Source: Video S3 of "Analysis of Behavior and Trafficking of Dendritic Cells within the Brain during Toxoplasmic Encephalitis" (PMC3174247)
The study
The authors use two-photon imaging, reporter mice and engineered Toxoplasma gondii parasites to examine CD11c+ cells in the mouse brain during chronic infection: what they are, how they behave and how they get there.

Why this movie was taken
It is part of the work on CD11c+ cells and T cells in the infected brain. A CD11c-YFP mouse received OT1-GFP T cells (CD8+, specific for ovalbumin) and was infected a day later with Pru-OVA parasites, which secrete ovalbumin; brains were typically imaged around day 21. YFP marks CD11c+ cells and GFP marks the transferred T cells. The paper gives no colour key for this movie; green is most likely GFP and yellow-orange YFP. Single panel: 3D rendering of a 30 µm stack from a live brain slice kept at 37°C. The printed clock runs from 0 to 10 min over 31 frames, about 20 s apart if even (the methods say 25–30 s). X and Y axis arrows are drawn; no scale bar is visible.

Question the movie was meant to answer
How do the T cells and the CD11c-YFP cells each behave over time, and what contact, if any, is there between them?

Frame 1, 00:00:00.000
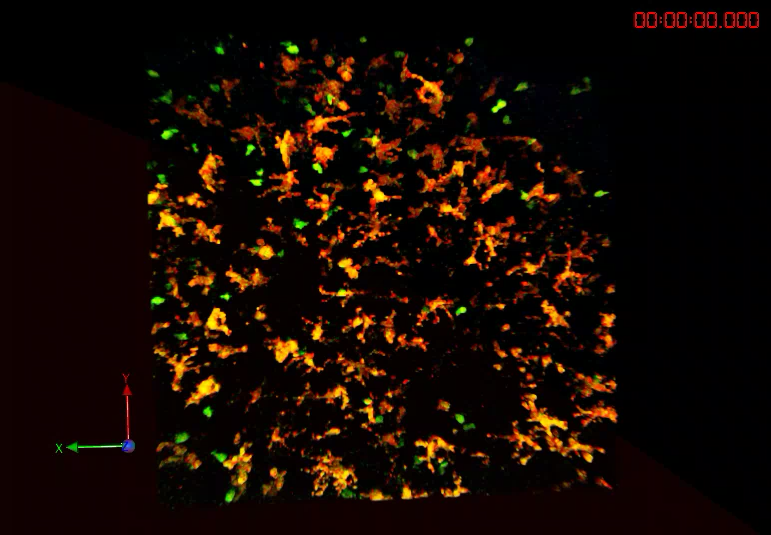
The infected brain has filled with two immune populations: CD11c-YFP cells, which can present antigen, and transferred OT-I CD8+ T cells, which recognise an ovalbumin peptide on MHC class I. Healthy brain parenchyma holds few of either; in chronic toxoplasmosis, other work shows CD8+ T cells helping to restrain the parasite through interferon-γ and killing of infected cells. Because these parasites secrete ovalbumin, a CD11c+ cell that has acquired it could display the peptide and make a passing T cell slow or stop. The movie probes whether that happens.

At this moment the CD11c+ cells form a dense, scattered population, many with several branching processes and others more compact, a mix that may reflect recruited dendritic cells alongside activated microglia, which YFP alone cannot separate. The cells that are most likely GFP+ T cells are fewer, small and process-free; some are round and others drawn out, a shape that suggests crawling but cannot prove it in a still. Several lie against or over CD11c+ cells, while others sit apart. In a rendered 30 µm stack overlap may only be a difference in depth, and with CD11c+ cells this crowded, chance encounters are expected. Only persistence over time will distinguish engagement from passing.

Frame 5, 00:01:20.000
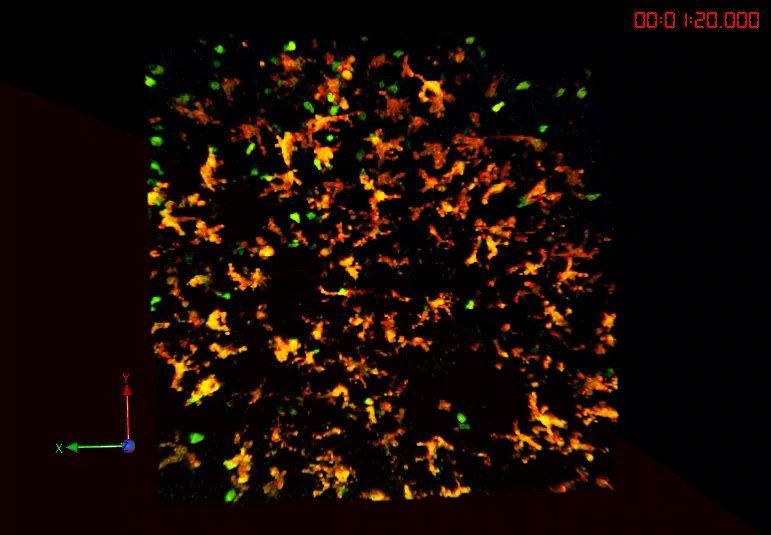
The two populations are already behaving differently: many T cells crawl, while the CD11c+ cells stay anchored. Over 80 seconds most CD11c+ cell bodies hold position and their overall branching pattern persists, with only subtle changes at process edges. Several T cells move about a body length or more and change shape between frames, which supports the earlier suspicion of crawling, probably actin-driven. One leaves the side of a rounded CD11c+ cell, and another advances to a branched one and dims there, perhaps moving out of the imaged depth.

Other T cells barely move. One remains on a long, thin CD11c+ process, one stays against a compact CD11c+ cell, and a pair lingers in a sparser region. The first two could be engaged through ovalbumin peptide on MHC class I, but 80 seconds is too short to tell, and the pair shows that T cells can also pause without obvious CD11c+ contact. The mix suggests scanning interspersed with pauses.

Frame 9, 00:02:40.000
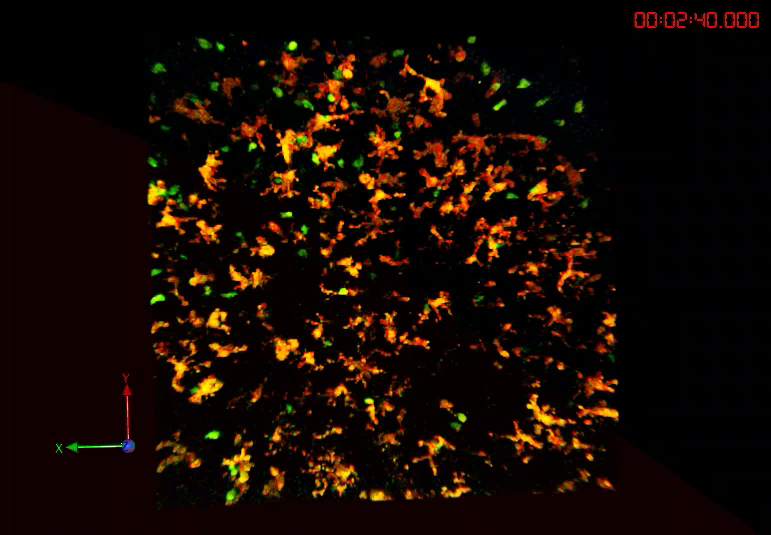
T cells now show more clearly two modes of behaviour around a CD11c+ network that stays put. Some keep crawling and treat CD11c+ cells as brief stops: one appears to pass the upper end of a branched cell and reach its far side within about 40 seconds, and another draws out and separates from a bright CD11c+ cell. Contacts this short suggest sampling, or simply squeezing past through crowded tissue.

Other T cells hold on. The one on the thin process has stayed for the full 160 seconds without shifting, and one remains against the compact CD11c+ cell while creeping about a body length along its flank, so staying in contact need not mean standing still. Their persistence makes chance overlap less likely and would fit recognition of ovalbumin peptide, though the movie does not show signalling.

In the sparser region only one of the pair is really arrested: it stays rounded and still, while its dimmer partner has crawled past it to the other side. This and another T cell that barely moves with no obvious CD11c+ partner show that stopping may also reflect unlabelled cells, local matrix or spontaneous pausing. CD11c+ cell bodies hardly shift; only fine processes appear to change, so T cell motility probably makes and breaks most contacts.

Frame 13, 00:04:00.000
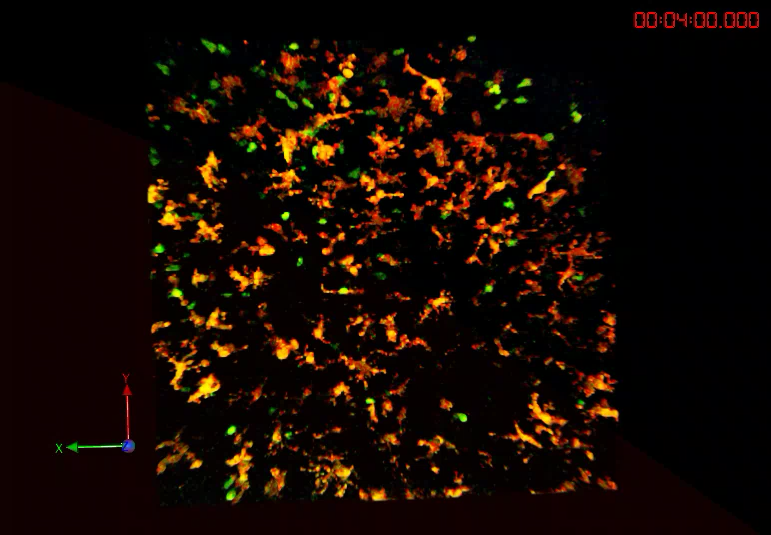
The split between roaming and holding T cells persists, so contact time appears to differ from cell to cell. The T cell on the thin CD11c+ process has now stayed for four minutes, and another still hugs the flank of the compact CD11c+ cell. A third remains at the tip of a long process throughout this interval, shifting only slightly. Such contacts would fit adhesion or ovalbumin-peptide recognition, but the movie cannot separate these.

Meanwhile, T cells converge on one another in an area with few CD11c+ cells. Elsewhere, one of two neighbouring T cells advances while the other moves less, suggesting that motility is set cell by cell. The former pair in the sparser region makes the same point: the rounded T cell stays put, while its dimmer partner keeps crawling around it and by now lies partly hidden against its far side. Two T cells in the same patch of tissue therefore behave oppositely, which argues against a purely local physical trap for the still one.

CD11c+ bodies mostly stay anchored, with one apparent exception: a bright cell elongates after about 40 seconds. Its tip carries GFP-like signal, so this could be a CD11c+ extension or an overlapping T cell crawling along it.

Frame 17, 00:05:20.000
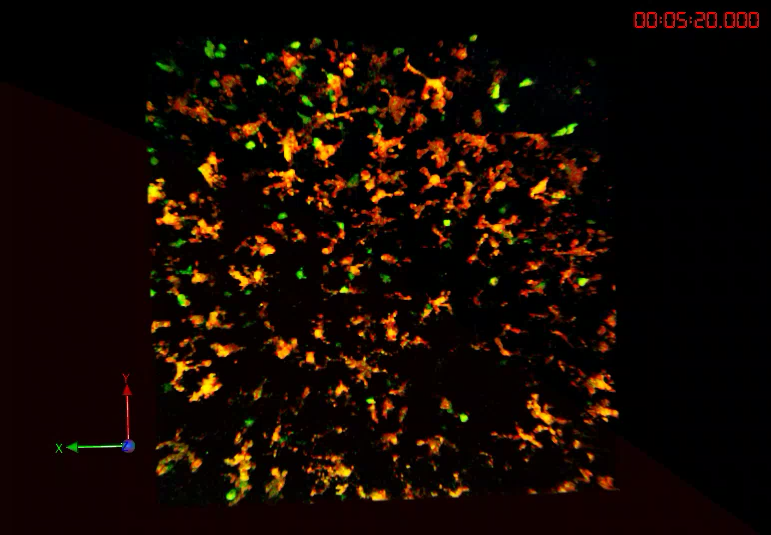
The T cells keep forming and breaking contacts while the CD11c+ cells hold their ground, and one earlier ambiguity is now largely settled. GFP signal at the tip of the bright elongated CD11c+ cell slides away within about 40 seconds and then fades, leaving the CD11c+ body in place and shorter. The apparent elongation was therefore most likely an overlapping T cell crawling along it.

The T cell at the tip of the long process also lets go: it shifts outward, stretches and meets another T cell approaching from beyond, so holding for minutes does not mean a permanent stop. By contrast, the T cell on the thin process has now stayed for 5 min 20 s, and the one on the compact CD11c+ cell creeps nearly another body length along its surface. If antigen recognition explains these long contacts, it may be released on different timescales, though local matrix or unlabelled cells could also hold a T cell.

Elsewhere, a T cell comes free of a branched CD11c+ cell and moves a little over half a body length into the gap before a slender one, growing brighter and rounder, probably rising through the slice or rounding up. In the sparser region the crawling partner leaves the still T cell and reaches the edge of a nearby CD11c+ cell.

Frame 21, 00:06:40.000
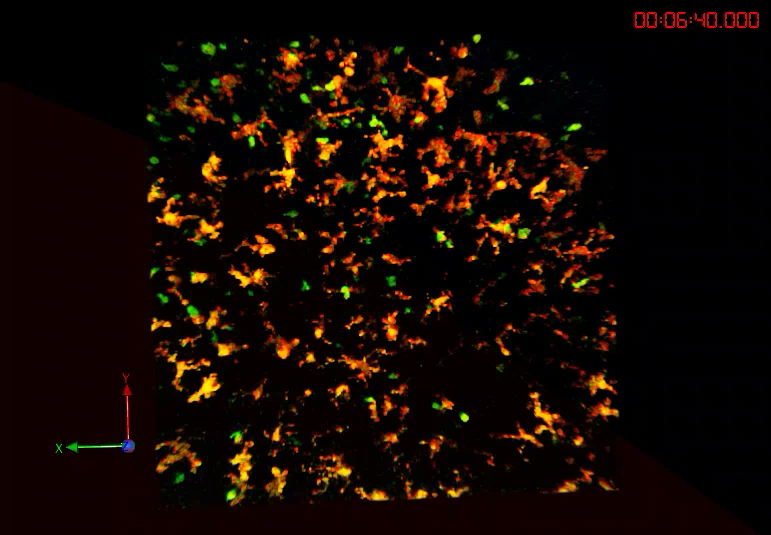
T cells are now gathering on some CD11c+ cells while others are left, so contact keeps changing hands on a nearly fixed scaffold. The bright, rounded T cell crawls about one and a half body lengths onto the slender CD11c+ cell, while a second, dimmer one already at that cell's far end hardly moves and brightens, until the two are nearly touching. T cells also collect between a long process and the top of a branched neighbour. Shared antigen or local chemokines could draw them together, but so could chance in crowded tissue.

The T cell on the thin process has now held for 6 min 40 s, and a second T cell visits it: this one comes off a neighbouring CD11c+ cell, merges in outline with the holder around 6:00–6:20 and now protrudes on the far side. It most likely crawls over or under the holder, so the protruding part is probably the visitor.

The T cell on the compact CD11c+ cell has worked its way round to the opposite side and flattens there, apparently without losing touch. That looks more like crawling over a surface than arrest.

Elsewhere, one T cell fades without travelling far and another brightens beside a branched cell, probably by changing depth. The lone T cell in the sparser region remains round and still, so prolonged arrest alone does not identify antigen recognition.

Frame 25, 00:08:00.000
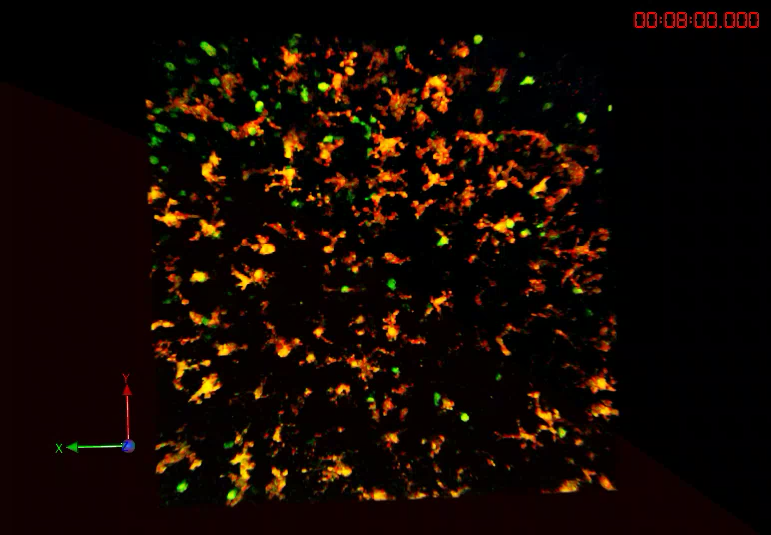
T cells keep regrouping around anchored CD11c+ cells, and the most persistent contact survives a visit from another T cell. The visitor to the thin process pulls clear on the far side by 7:00 as a separate cell, moves slightly further and fades by 8:00, probably leaving the imaged depth. A compact T cell remains at the original spot, which has now been occupied for 8 minutes. Most simply the holder stayed put while the other crossed, which would fit firm adhesion; since their outlines merged, the two could instead have swapped places.

Beside the long process, the T-cell cluster draws out into a chain along the flank of the branched cell, which looks more like cells crawling in file than a fixed cluster. Another T cell slides about a body length onto a CD11c+ cell and overlaps it by the end. Several GFP+ spots now lie on or beside another branched cell, possibly through shared antigen, chemokines or crowding.

Some T cells brighten or vanish with little sideways travel, probably changing depth. CD11c+ bodies hold position while fine processes vary, so T cells still drive most encounters.

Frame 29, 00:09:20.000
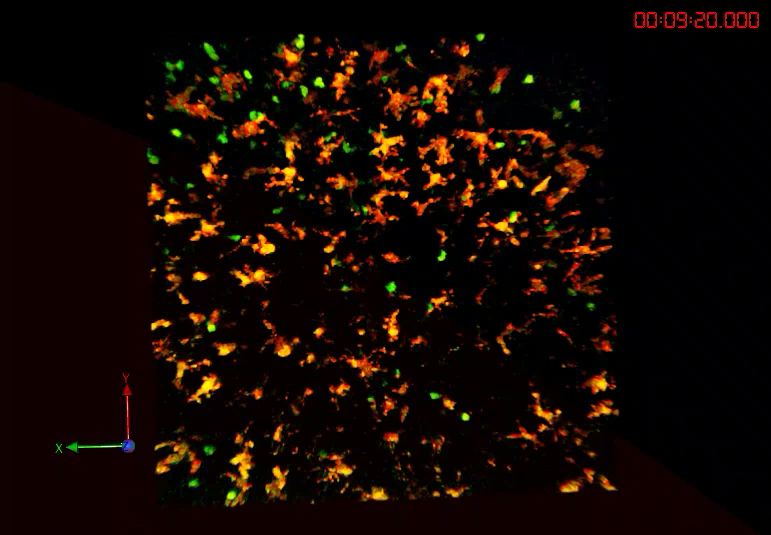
The T-cell gatherings are dissolving, which suggests loose traffic around CD11c+ cells rather than stable clusters. The chain between the long process and its branched neighbour thins to a few faint spots, and the spots around another branched cell drop to about one, through crawling away, a change of depth, or both.

Elsewhere, contacts change hands. One T cell appears to leave a branched CD11c+ cell and cross to a process of its neighbour, while another draws out beside a CD11c+ cell and then slides away. A third stretches toward a CD11c+ cell near the upper edge, then rounds up against it and stays for the last 40 seconds or so.

The T cell on the thin process has now held for 9 min 20 s, though it dims late. Prolonged arrest there fits antigen recognition, but the lone T cell still lingering without an obvious CD11c+ partner keeps other causes open. CD11c+ bodies remain anchored, so T-cell motility sets most encounters.

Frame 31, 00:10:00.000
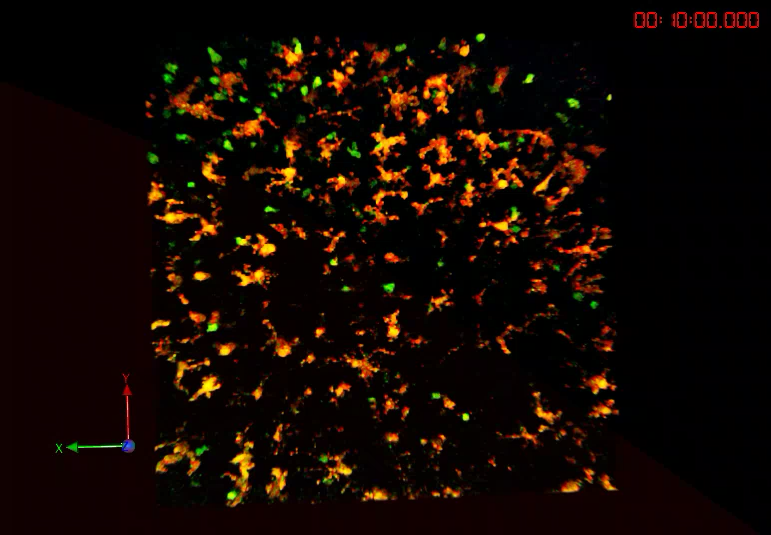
The infected tissue ends the ten minutes as it began, with mobile T cells repeatedly touching and releasing CD11c+ cells that hardly shift. In the last 40 seconds, one T cell edges from an outlying process toward the body of a branched CD11c+ cell and brightens there. Signal capping another CD11c+ cell shrinks to a faint trace, so that contact ends or the T cell changes depth. A third T cell stretches between two branched cells, while another brightens almost in place, probably by moving in depth.

Persistent associations remain. A T cell still hugs the compact CD11c+ cell, on the side opposite where it was at the start. A T cell also still occupies its spot on the thin process; it has dimmed, but less than the process beneath it, so this part of the tissue is probably sinking out of the imaged depth rather than losing its T cell. The lone T cell also stays put, so arrest does not require an obvious CD11c+ partner.

The combination fits scanning with occasional longer engagement, possibly through ovalbumin peptide, but shows neither recognition nor signalling. In Toxoplasma-infected lymph nodes, sustained T cell–dendritic cell contacts required cognate antigen, and many outlasted sessions of 12–15 minutes [PMC2700268], so this recording may cut long ones short.

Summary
In this chronically infected brain slice, CD11c-YFP cells form a nearly fixed, branched scaffold through which transferred OT-I T cells crawl, so T-cell movement makes and breaks most contacts. Over 80 seconds the median tracked T cell moves about half a body length, and the fastest quarter more than one, whereas CD11c+ bodies move about a fifth as far as the median T cell. By 2:40, some T cells were passing CD11c+ cells within about 40 seconds while others stayed. Holding was not always permanent: a T cell at the tip of a long process let go by 5:20. T cells gathered around some CD11c+ cells at 6:40, strung into a chain by 8:00 and largely dispersed by 9:20. A spot on a thin process stayed occupied for all ten minutes, most simply by one T cell, even as a second T cell crossed it between about 5:20 and 7:00. Another T cell kept touching a compact CD11c+ cell throughout but crept from one side of it to the other. Peptide recognition on MHC class I could explain such contacts, but neither recognition nor signalling is shown. Some T cells appeared or faded in place, probably by changing depth or because the tissue itself drifted in depth: CD11c+ signal falls in some regions and rises in others.

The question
The movie answers this partly. It is clear on behaviour: comparing 0:00, 2:40, 5:20, 8:00 and 10:00, many T cells are displaced while most CD11c+ bodies stay put and their fine processes vary. Contacts are probably of three kinds: brief encounters (1:20–2:40), fixed holding for the whole recording, as on the thin process, and prolonged contact in which the T cell crawls over the CD11c+ cell, as on the compact cell. The movie is weaker on contact itself, because overlap in a 30 µm rendering may hide a gap in depth. It cannot show whether ovalbumin caused the arrests, and ten minutes cuts long contacts short.

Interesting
1. A T cell in a sparser region stays rounded and almost still for ten minutes with only thin YFP+ fragments beside it, while a second T cell crawls around it and moves on to a CD11c+ cell (0:00–5:40). It might be engaging an unlabelled infected cell, be held by matrix, or be unhealthy. In other work with OT-I cells and ovalbumin-expressing Toxoplasma, rounded, non-motile OT-I cells were seen near a brain cyst, yet most brain OT-I cells at day 28 lacked a reporter of recent receptor signalling [PMC9249239]. I am confident of the arrest, not its cause. Labelled parasites, a calcium reporter in the T cells and MHC class I blockade would help separate these.

2. T cells are concentrated toward one side of the field (about two thirds in the upper half at 0:00), whereas CD11c+ bodies divide about evenly. CD11c+ density alone may therefore not set T-cell position; a nearby vessel, parasite focus or chemokine source might. I am fairly sure of the pattern at the start in this one slice; it strengthens later, but drift in depth probably contributes. Labelling vessels and parasites and mapping more fields would test it.

3. T cells briefly line up between neighbouring CD11c+ cells (8:00), then disperse. They may share a matrix track or follow a chemokine, but coincidence is quite possible, so my confidence is low. Three-dimensional tracking against randomised tracks, with second-harmonic imaging of fibrillar collagen and chemokine-receptor blockade, could test this.

